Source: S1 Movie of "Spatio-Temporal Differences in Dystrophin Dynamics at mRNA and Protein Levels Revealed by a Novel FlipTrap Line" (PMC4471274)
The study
The authors characterise Gt(dmd-citrine)ct90a, a zebrafish line in which the yellow fluorescent protein Citrine is inserted as an extra exon in the endogenous dystrophin (dmd) gene, so that full-length dystrophin carries a fluorescent tag. Dystrophin links actin filaments in muscle fibres to the extracellular matrix.

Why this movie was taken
To follow the tagged protein live while trunk somites develop into muscle. One untreated Gt(dmd-citrine)ct90a embryo is filmed by confocal microscopy, dorsal view, as z-stack projections. Green: Dmd-citrine fusion protein. Red: BODIPY-TR methyl ester, a vital counterstain showing general tissue and cell outlines. Detector gain was kept high for the green signal. Single panel with grey side margins; 149 frames. The caption gives 18 to 35 hours post-fertilization; the printed clock runs from 0 to about 19 h 27 min, so the two do not match exactly. Scale bar 50 µm; the scale and clock text is mirrored, so left-right orientation may be flipped.

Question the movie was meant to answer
Where and when is Dmd-citrine detected in the developing trunk, and does its signal change over time?

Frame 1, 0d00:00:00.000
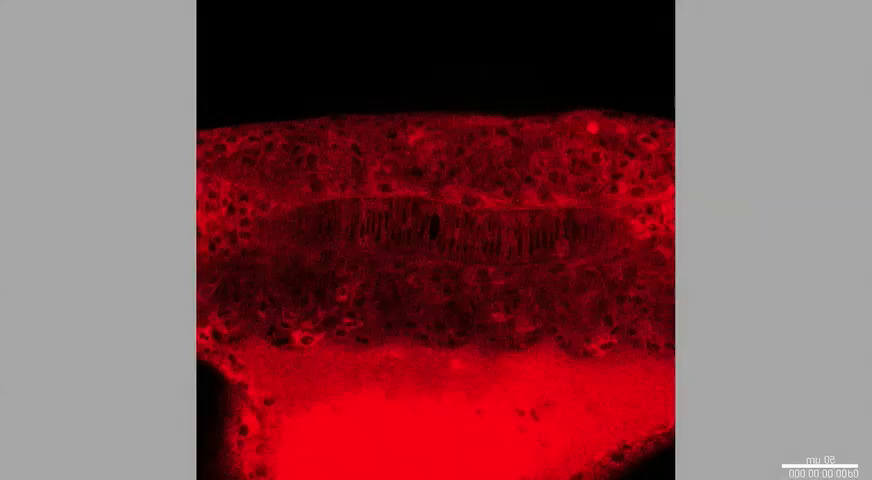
This is the trunk of a zebrafish embryo as its segmented paraxial mesoderm turns into muscle. The midline rod is most likely the notochord: its flattened cells span the rod like stacked coins, and one dark oval among them may be an early vacuole. Somite tissue lies on either side, and the lipid-rich yolk beside it takes up BODIPY-TR so strongly that it saturates. The dye largely spares nuclei, so cells in the somite tissue appear as pale-rimmed dark centres.

Somite cells normally elongate along the body axis into fibres that anchor at segment borders, the future myosepta. There dystrophin links cortical actin, through the dystroglycan complex, to laminin-rich matrix, so that contractile force does not tear fibres loose. Because Citrine sits inside the endogenous dmd gene, its signal reports where and when the full-length protein itself accumulates, under native control.

At present the tissue looks premuscular: most somite cells are compact and roundish, without clear arrays of long fibres, and segment borders are hard to make out. No Dmd-citrine is evident even at high gain, so the protein is absent or below detection; dmd transcription could already have begun. If dystrophin follows fibre attachment, Citrine should first concentrate at the segment borders.

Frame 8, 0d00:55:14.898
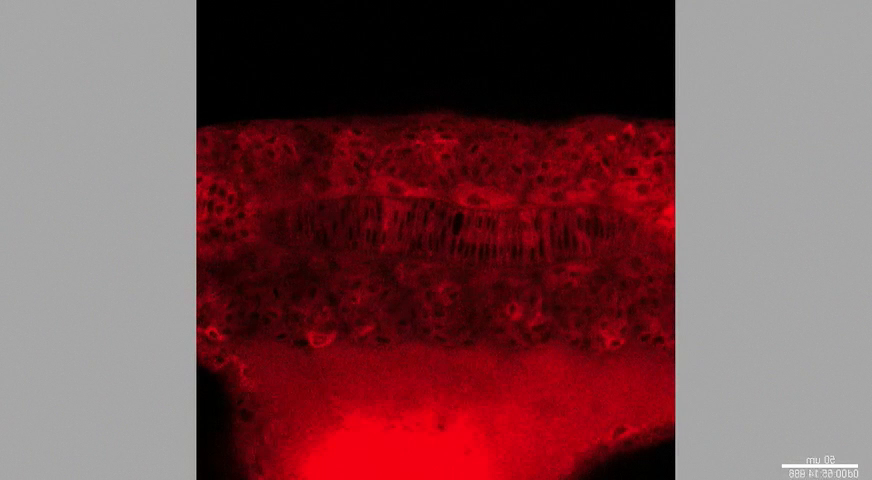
The trunk is almost entirely pre-dystrophin: somite cells are still mostly compact, with no ordered fibres spanning a segment, and no repeated Dmd-citrine signal marks the segment borders even at high gain. One tiny exception flickers. A punctum brightens at the medial edge of one somite, beside the notochord, at about 30 to 40 minutes, next to a dark oblique line that may be a new cleft, and is gone again by the end of the interval. It could be a first dystrophin cluster in a medial cell that the plane briefly caught, or debris or autofluorescence. Myogenic transcription and early sarcomere assembly could be under way unseen.

The notochord cells now appear as a longer, clearer row of transverse slits. Continued stacking and early vacuolation could contribute, but the saturated yolk area shrinks and other cells come into view over the same interval, so a shift of the optical plane explains much of it. The dark oval persists without enlarging, giving no support for an inflating vacuole. Large cells elongated along the notochord's edge also become distinct; they may be adaxial slow-muscle precursors, though BODIPY-TR cannot identify them and midline cells such as floor plate or hypochord are possible.

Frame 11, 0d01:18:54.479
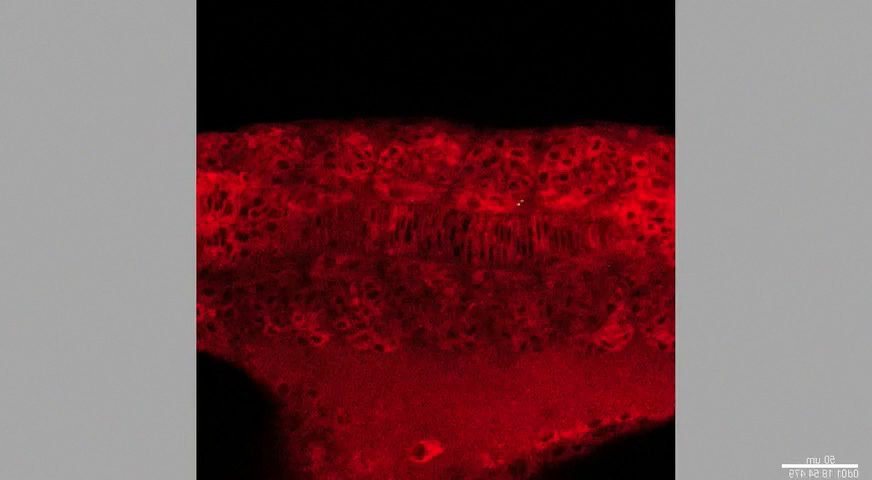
A stronger candidate Dmd-citrine signal has appeared where a lone punctum flickered about 40 minutes earlier: a pair of tiny puncta at the medial edge of one somite, beside the notochord. They are faint at first, then brighter in the same place, and their return to this site argues against random detector noise, though debris or autofluorescence remains possible. They brighten exactly as the optical plane makes its largest jump, so this moment may mark when existing protein came into view rather than when it was made. If real, the puncta probably mark dystrophin clustering at the membrane of an early-differentiating cell. In other work, adaxial slow-muscle precursors beside the notochord are the first to elongate and span the somite (PMC3486873), and fibre tips concentrate dystrophin (PMC4601390). The puncta lie near a segment border, but I cannot place them on it with confidence.

The somites on that side now read as rounded blocks separated by narrow clefts, the future myosepta. Their cells remain mostly compact, so most of the tissue still lacks both visible fibres and tagged protein. The saturated yolk drops out and the notochord's dark oval fades with the depth change, so the clearer segmentation is at least partly a new depth, not fresh boundary formation.

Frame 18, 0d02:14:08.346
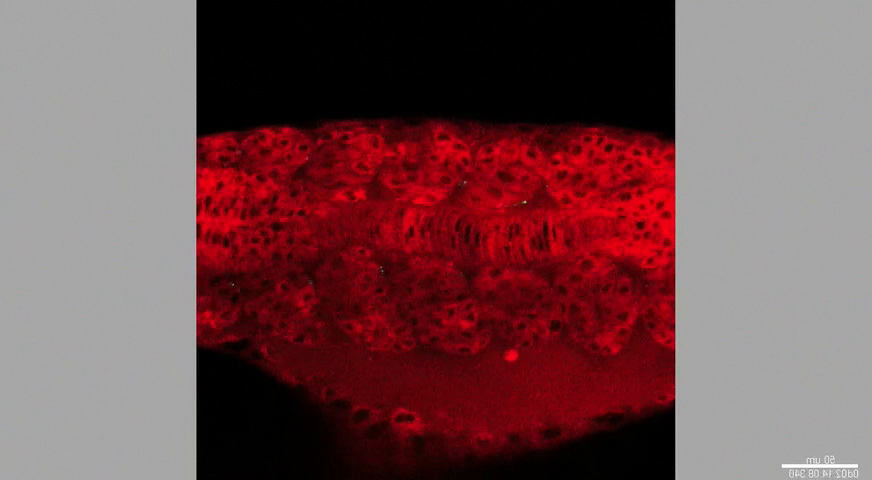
Dmd-citrine is now accumulating at repeated sites along the trunk: faint puncta have appeared on both sides of the notochord, most of them where a segment border meets the medial edge of the somites. This segmental, bilateral pattern makes debris or autofluorescence an unlikely explanation for the set, although individual faint spots still flicker. The earliest signal remains the brightest and now forms a short streak along the medial somite edge, slightly off the nearest cleft, so its identity is less secure.

Some medial cells beside the notochord look elongated between neighbouring clefts, with puncta near their ends. They are probably slow-muscle precursors that have spanned the segment and begun assembling dystrophin where their tips meet border matrix, before most lateral cells, which remain compact and unlabelled. Wedge-shaped gaps now separate adjacent somites at the notochord. Somite rounding could open them, but the still-shifting depth also contributes, and may have revealed some puncta rather than the cells newly making them.

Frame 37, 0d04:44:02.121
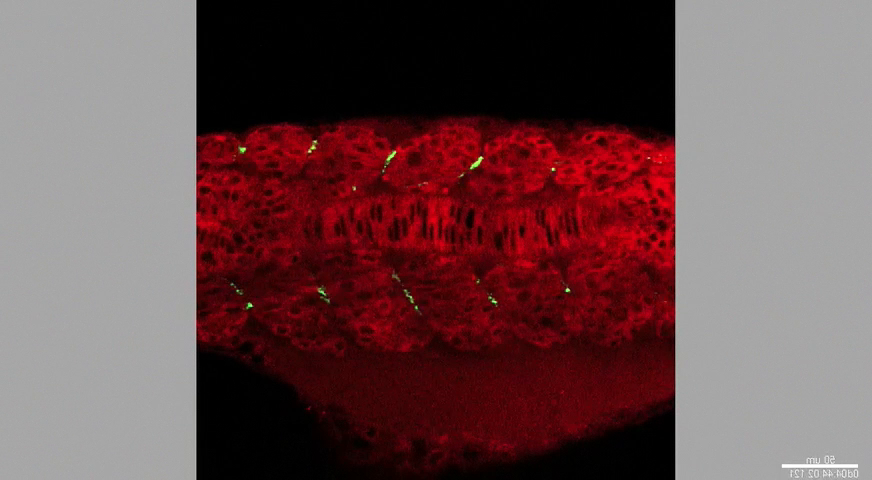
Dystrophin is now building up along the segment borders, the future myosepta. On both sides of the notochord, the scattered Dmd-citrine puncta have given way to brighter clusters and oblique, beaded streaks between neighbouring somites. The signal stays faint at first, then strengthens over roughly the second half of the interval. Because it stays mostly restricted to borders, the protein is probably retained at fibre tips by dystroglycan and matrix. Each bead could be one or a few fibre ends.

The borders do not mature in step: some have streaks while those toward one end of the field have only puncta, consistent with staggered somite age. The strongest signal now lies lateral to the medial edge. In other work, slow fibres migrate laterally and fast fibres elongate behind them, so either could extend the attachments, though depth shift also contributes. Some somite cells look more elongated, but many remain compact.

The early streak along the medial somite edge fades, but similar clusters then appear at the medial edge of two neighbouring somites, away from the borders. One is short-lived; the other, about midway between its borders, brightens late in the interval. In other work, acetylcholine receptors gather at the centre of adaxial muscle cells, on their medial face, before motor axons arrive (PMC2809748), so these could be mid-fibre membrane specialisations rather than attachment sites; that is a guess. Wider dark spaces in the notochord may reflect vacuolation.

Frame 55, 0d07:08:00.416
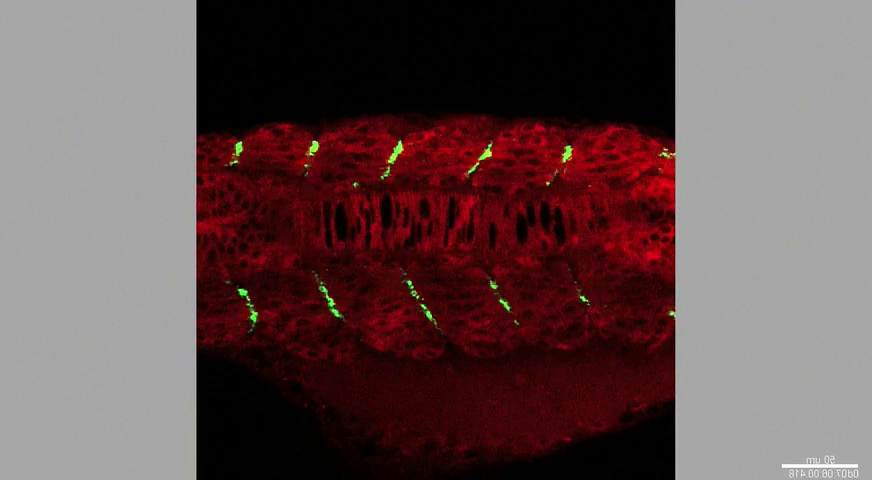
Dystrophin keeps accumulating at the segment borders, and the attachment zone is filling in. Beads and short streaks of Dmd-citrine gradually brighten and merge into longer oblique stripes, while somite interiors stay nearly free of signal. BODIPY-TR dims over the same period, so a general brightening of the image cannot explain the rise. Probably more fibre ends are reaching each border and each is retaining more protein; high gain may now clip the brightest patches. The compact cluster midway between two borders stays at the same medial site throughout, so it is not a passing speck.

The lagging borders are catching up: those with single puncta gain streaks, and another border lights up at that end of the field. This supports staggered somite age and suggests that this end is posterior. More somite cells now look elongated along the body axis between labelled borders, as expected of maturing fibres.

In the notochord, narrow slits widen progressively into large dark ovals, strengthening the case for vacuolation. The same slits also advance toward the presumed posterior end by roughly 8 to 10 µm more than the segment borders do. In other work, expansion of vacuolating cells pushes the notochord posteriorly past the somites (PMC8327291), which fits, though depth drift could add to the shift.

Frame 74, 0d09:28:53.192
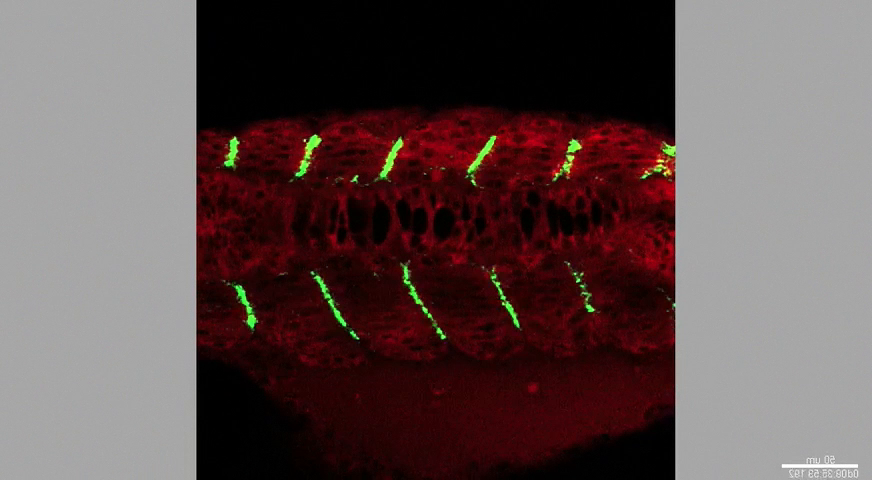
The fibre attachment zones are consolidating: Dmd-citrine is turning from rows of beads into nearly continuous bands along the segment borders. Gaps fill gradually on both sides of the notochord, and several bands lengthen toward its edge or laterally. Fibre ends are probably packing side by side along the border matrix, each retaining more dystrophin. The thickest bands now look solid, so clipping at high gain could hide further accumulation.

The presumed posterior borders remain patchier, and a scattered cluster brightens at the edge of that end, so the staggered sequence continues. A thin, axis-parallel streak also appears at the medial edge of one somite, then breaks down to a few puncta. It could be dystrophin along the side of a medial fibre, but a depth shift could produce the same coming and going. Somite interiors otherwise stay nearly unlabelled.

Notochord vacuoles are becoming fewer, rounder and wider in this plane, consistent with continued inflation, though shifting depth changes which ones are seen.

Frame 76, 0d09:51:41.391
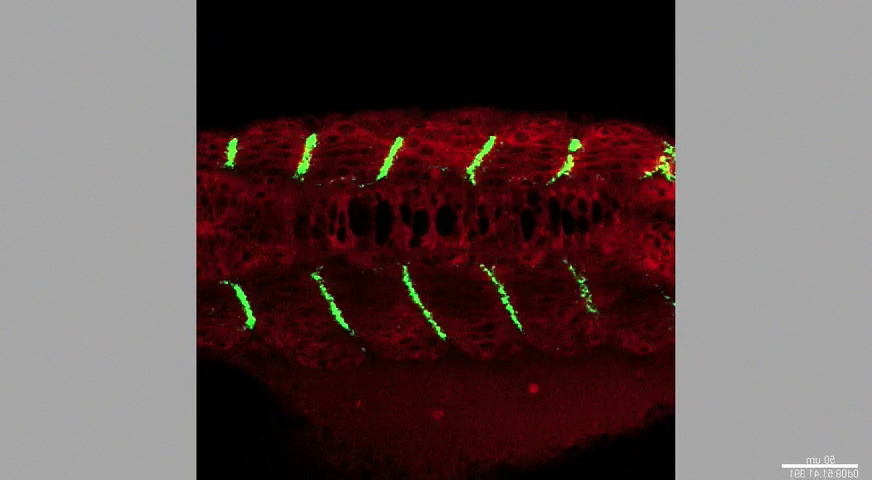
The attachment zones are mostly holding steady and filling in slightly. Dmd-citrine stays at the same segment borders, with no new border or general fibre-surface signal appearing in this short interval. This stability fits dystrophin held by its membrane complex at fibre ends, although it cannot reveal molecular turnover; in other work, both a stable, tightly bound pool and a fast-exchanging bound pool occur at the fibre membrane (PMC4601390).

Modest local gains continue. On the yolk side, the two bands nearest the presumed posterior end cover more of their borders but stay beaded; on the other side, the medial half of one patchy band becomes more solid. Medial tails at some bands lengthen while others shorten, so deeper or more medial fibre tips may be adding dystrophin, but small depth changes could also expose or hide them.

The compact cluster along one medial somite edge loosens into a faint row of puncta, so it still does not behave like a stable attachment. The large notochord vacuoles largely keep their arrangement; any further inflation is too small to separate from depth changes.

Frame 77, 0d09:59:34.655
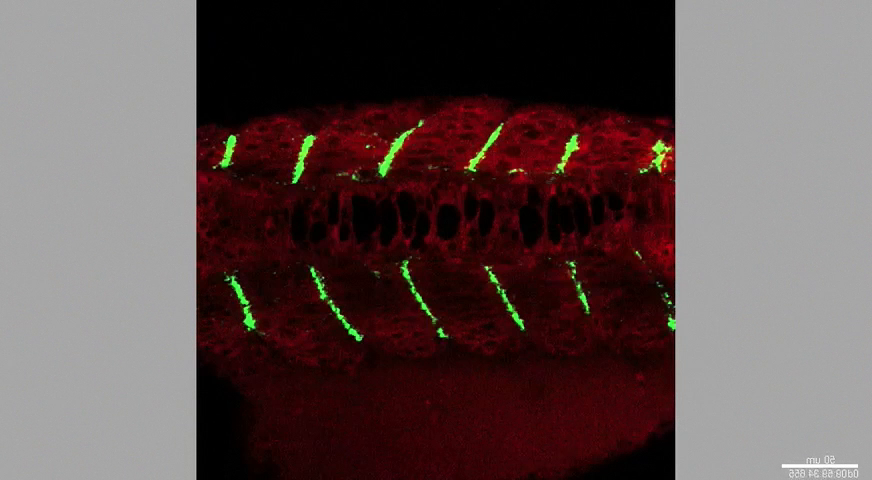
The attachment zones probably changed little in these eight minutes; the optical depth seems to have moved abruptly. The notochord suddenly shows a longer, more crowded row of large vacuoles, while somite texture and border outlines change on both sides. That is too much, too widely and too quickly for vacuole inflation or new fibre attachment. The earlier drop in vacuole number was therefore probably a depth effect, although the longer trend from narrow slits to wide ovals still supports inflation.

The new depth is informative about dystrophin. Dmd-citrine still marks the same segment borders, with bands slightly shifted, longer or thinner, so each probably cuts through a sheet of fibre ends extending in depth. A broken row of puncta at the presumed posterior end now traces more of a less mature border.

A short streak along one medial somite edge is brighter again. Its return with the shift fits a depth-restricted pool, perhaps along a medial fibre's side, but its identity remains open.

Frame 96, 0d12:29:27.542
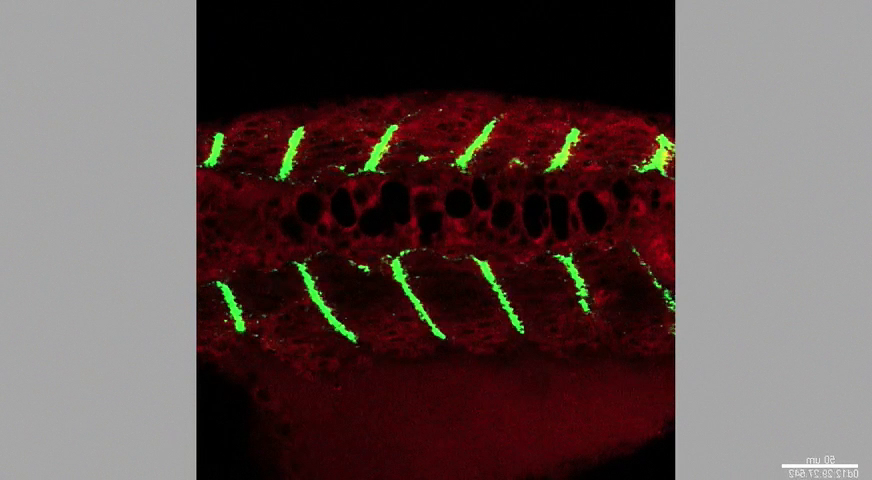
The attachment zones are still gaining dystrophin: over two and a half hours the Dmd-citrine bands thicken gradually, and on the side facing the yolk thin, beaded lines become nearly solid. Broken stretches persist at the presumed posterior end. More fibre ends and more protein per end could both contribute, but clipping and depth prevent separating them.

At several borders on that side, the band's medial end bends into a thin, punctate tail along the edge facing the notochord, so some dystrophin probably lies on the sides of medial fibres or their matrix-facing surface.

Small clusters also recur along the medial somite edges, roughly midway between borders on both sides; one brightens while another fragments. This repeated position makes debris unlikely. They could be early postsynaptic sites: in other work, receptor clusters and motor axons meet medial muscle mid-segment (PMC2809748) and dystrophin collects at putative neuromuscular junctions (PMC4601390). No synaptic marker tests this here.

Notochord vacuoles become rounder and broader, consistent with inflation, although depth still affects which are seen. Individual vacuoles also creep toward the presumed posterior end while the segment borders now drift the other way, separating by about 13 µm, so the notochord is probably still sliding past the muscle.

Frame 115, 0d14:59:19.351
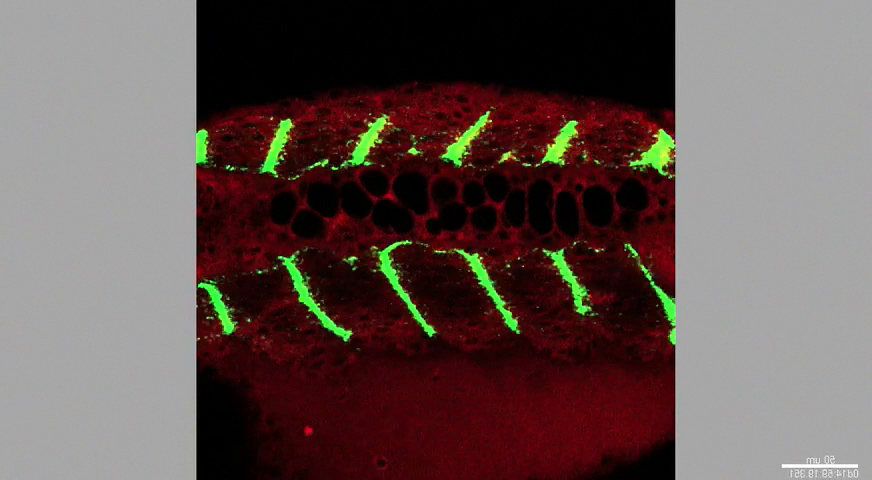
Dystrophin is now spreading beyond the main attachment zones while those zones still gain protein. The Dmd-citrine bands thicken by about 30%, and the lagging border at the presumed posterior end on the yolk side turns from a broken row into a nearly solid band, so it is catching up. Clipping hides how much the older bands gain.

The clearest change is medial. The thin tails at band ends brighten and link with puncta along the somite edge into a beaded line beside the notochord, although parts break up again on the side away from the yolk. Medial fibres are probably placing dystrophin where their sides meet the perinotochordal matrix. The mid-segment clusters persist, so a synaptic origin remains possible.

Puncta also become more common inside somites, many near borders. They more than double on the side away from the yolk and rise modestly on the other. They are absent from the notochord and yolk, so uniform detector noise is an unlikely source; they probably mark early dystrophin along fibre sides, though muscle autofluorescence is not excluded.

Notochord vacuoles become rounder and pack against one another with thin walls between them, as expected of inflation in a confined sheath; depth may still add some to view. They keep moving toward the presumed posterior end as the borders move the other way.

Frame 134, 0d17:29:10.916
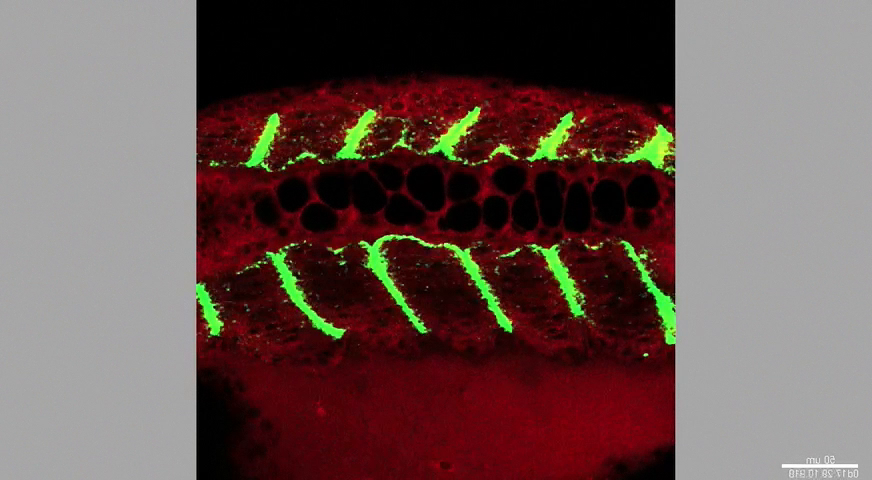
Dystrophin is now lining the medial face of the muscle, almost continuously on the side away from the yolk, where broken puncta join into a nearly unbroken line. On the yolk side it remains patchier, although the beaded links between two borders gradually become a solid arch. This persistence makes stable attachment along fibre sides to perinotochordal matrix more likely than a passing depth effect.

The mid-segment clusters away from the yolk turn into small peaks joined to this line and pointing into the somites, one trailing puncta laterally. Dystrophin may line a notch in the muscle surface, perhaps where a motor axon enters; a purely postsynaptic cluster would not require continuity with the line. Puncta inside the somites also increase, while the main bands widen only modestly, by about 5 to 10%, with clipping hiding further gain.

A small vacuole at one end of the notochord row gradually widens. Recognisable vacuoles and the segment borders continue to drift in opposite directions along the axis, by about 12 µm relative to each other in two and a half hours. Muscle texture moves with the borders on both sides, so the notochord is probably sliding past the muscle rather than a tilting plane mimicking it.

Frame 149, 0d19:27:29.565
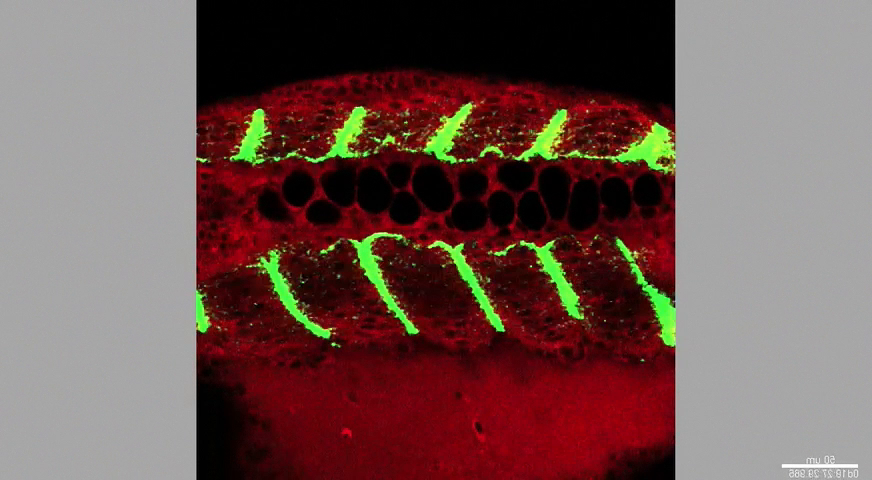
Dystrophin's main attachment zones are thickening much more slowly: the Dmd-citrine bands keep their borders and widen by only a few per cent away from the yolk and slightly more on the yolk side. They are approaching a plateau in width rather than having reached one, and clipping could hide further accumulation. Protein still builds elsewhere. Away from the yolk, the medial lining becomes thicker and less beaded, and puncta increase inside the somites on both sides, probably dystrophin along fibre sides. BODIPY-TR also brightens here, so counterstain dimming no longer serves as a control, but Citrine background in the yolk falls, which argues against a general rise in that channel.

On the yolk side, the arch thins at one point and shows an open gap between its two borders only in the final frame. That is probably a small depth change rather than protein loss. The mid-segment peaks remain, while the lateral puncta above one fade late; an axon entry notch is still only a guess.

The same vacuoles keep moving toward the presumed posterior end as the borders move the other way. Over the last nine and a half hours they have separated by about 50 µm, most of a segment, and segments have lengthened by about 15 to 20% since 4 h 44 min. In other work, notochord expansion both slides the notochord posteriorly and lengthens the segmented axis (PMC8327291). Overall, detectable dystrophin began as puncta, filled the segment borders, then extended along medial fibre surfaces.

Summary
Dystrophin ties fibre actin to the surrounding matrix, and in this trunk it gathers where developing muscle makes contact with that matrix. At the start, somite cells are compact and no Dmd-citrine is evident. A lone punctum flickers at a medial somite edge at about 40 min and returns as a pair at 1 h 19 min, as the optical plane jumps. By 2 h 14 min puncta recur on both sides of the notochord, mostly where segment borders meet the medial somite edges, while some cells elongate. They become beaded streaks along the borders by 4 h 44 min and nearly continuous bands by about 9 h 36 min, probably as more fibre ends arrive and each retains more protein. Borders toward one end, presumably posterior, lag and then catch up. From about 11 h, tails extend from the bands along the medial somite edges. By 17 h 29 min they form a nearly continuous lining away from the yolk and a patchier one on the yolk side. In the last two hours the bands widen only slowly. Meanwhile, narrow slits in the notochord give way to large, packed vacuoles, and the notochord slides toward the presumed posterior end relative to the muscle.

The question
Dmd-citrine is detected mainly at the segment borders, the future myosepta, and later also along the medial muscle surface, with sparse puncta inside somites. It is not evident at 0 h, repeated at borders by 2 h 14 min (roughly 20 hours post-fertilization if the movie starts at 18), banded by about 9 h 36 min, and most extensive in the last hour. The movie answers location and overall increase clearly. BODIPY-TR dims as the signal rises until about 12 h, so general brightening is not the cause of the early rise. BODIPY-TR then partly recovers, but Citrine background in the yolk does not rise with it, and puncta are essentially confined to muscle. Exact onset and late amounts are answered only partly, because depth shifts, detection limits and clipping at high gain interfere, and only one embryo is shown.

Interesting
1. Dystrophin lines the medial muscle face beside the notochord, after the borders fill. Fibre sides may attach to perinotochordal matrix as well as fibre tips to myosepta. I am fairly confident of the pattern, less of the cause. Laminin and membrane co-labelling in full z-stacks, with mosaically marked fibres, would test it.

2. Small clusters recur roughly midway between borders on the medial muscle edge, one persisting from about 4 h 20 min, and away from the yolk they become peaks on the medial lining. They could be early synaptic sites or notches where motor axons enter: in other work acetylcholine receptors gather at this medial, mid-fibre position before axons arrive (PMC2809748), and dystrophin collects at putative neuromuscular junctions (PMC4601390). The recurrence is convincing; the identity is a guess. Alpha-bungarotoxin and a motor-axon reporter would test it, as would motor-neuron ablation.

3. The notochord slides past the muscle toward the presumed posterior end through most of the movie, by about 50 µm, most of a segment, in the last nine and a half hours; segments lengthen by about 15 to 20% after 4 h 44 min. Vacuole inflation could drive both, since in other work expanding notochord cells move posteriorly past the somites and lengthen the segmented axis (PMC8327291). Confidence in the slide is fairly high, because the same vacuoles can be followed and muscle texture moves with the borders; the cause is not tested here. Tracking nuclei in both tissues in three dimensions, with and without blocked vacuolation, would test it.

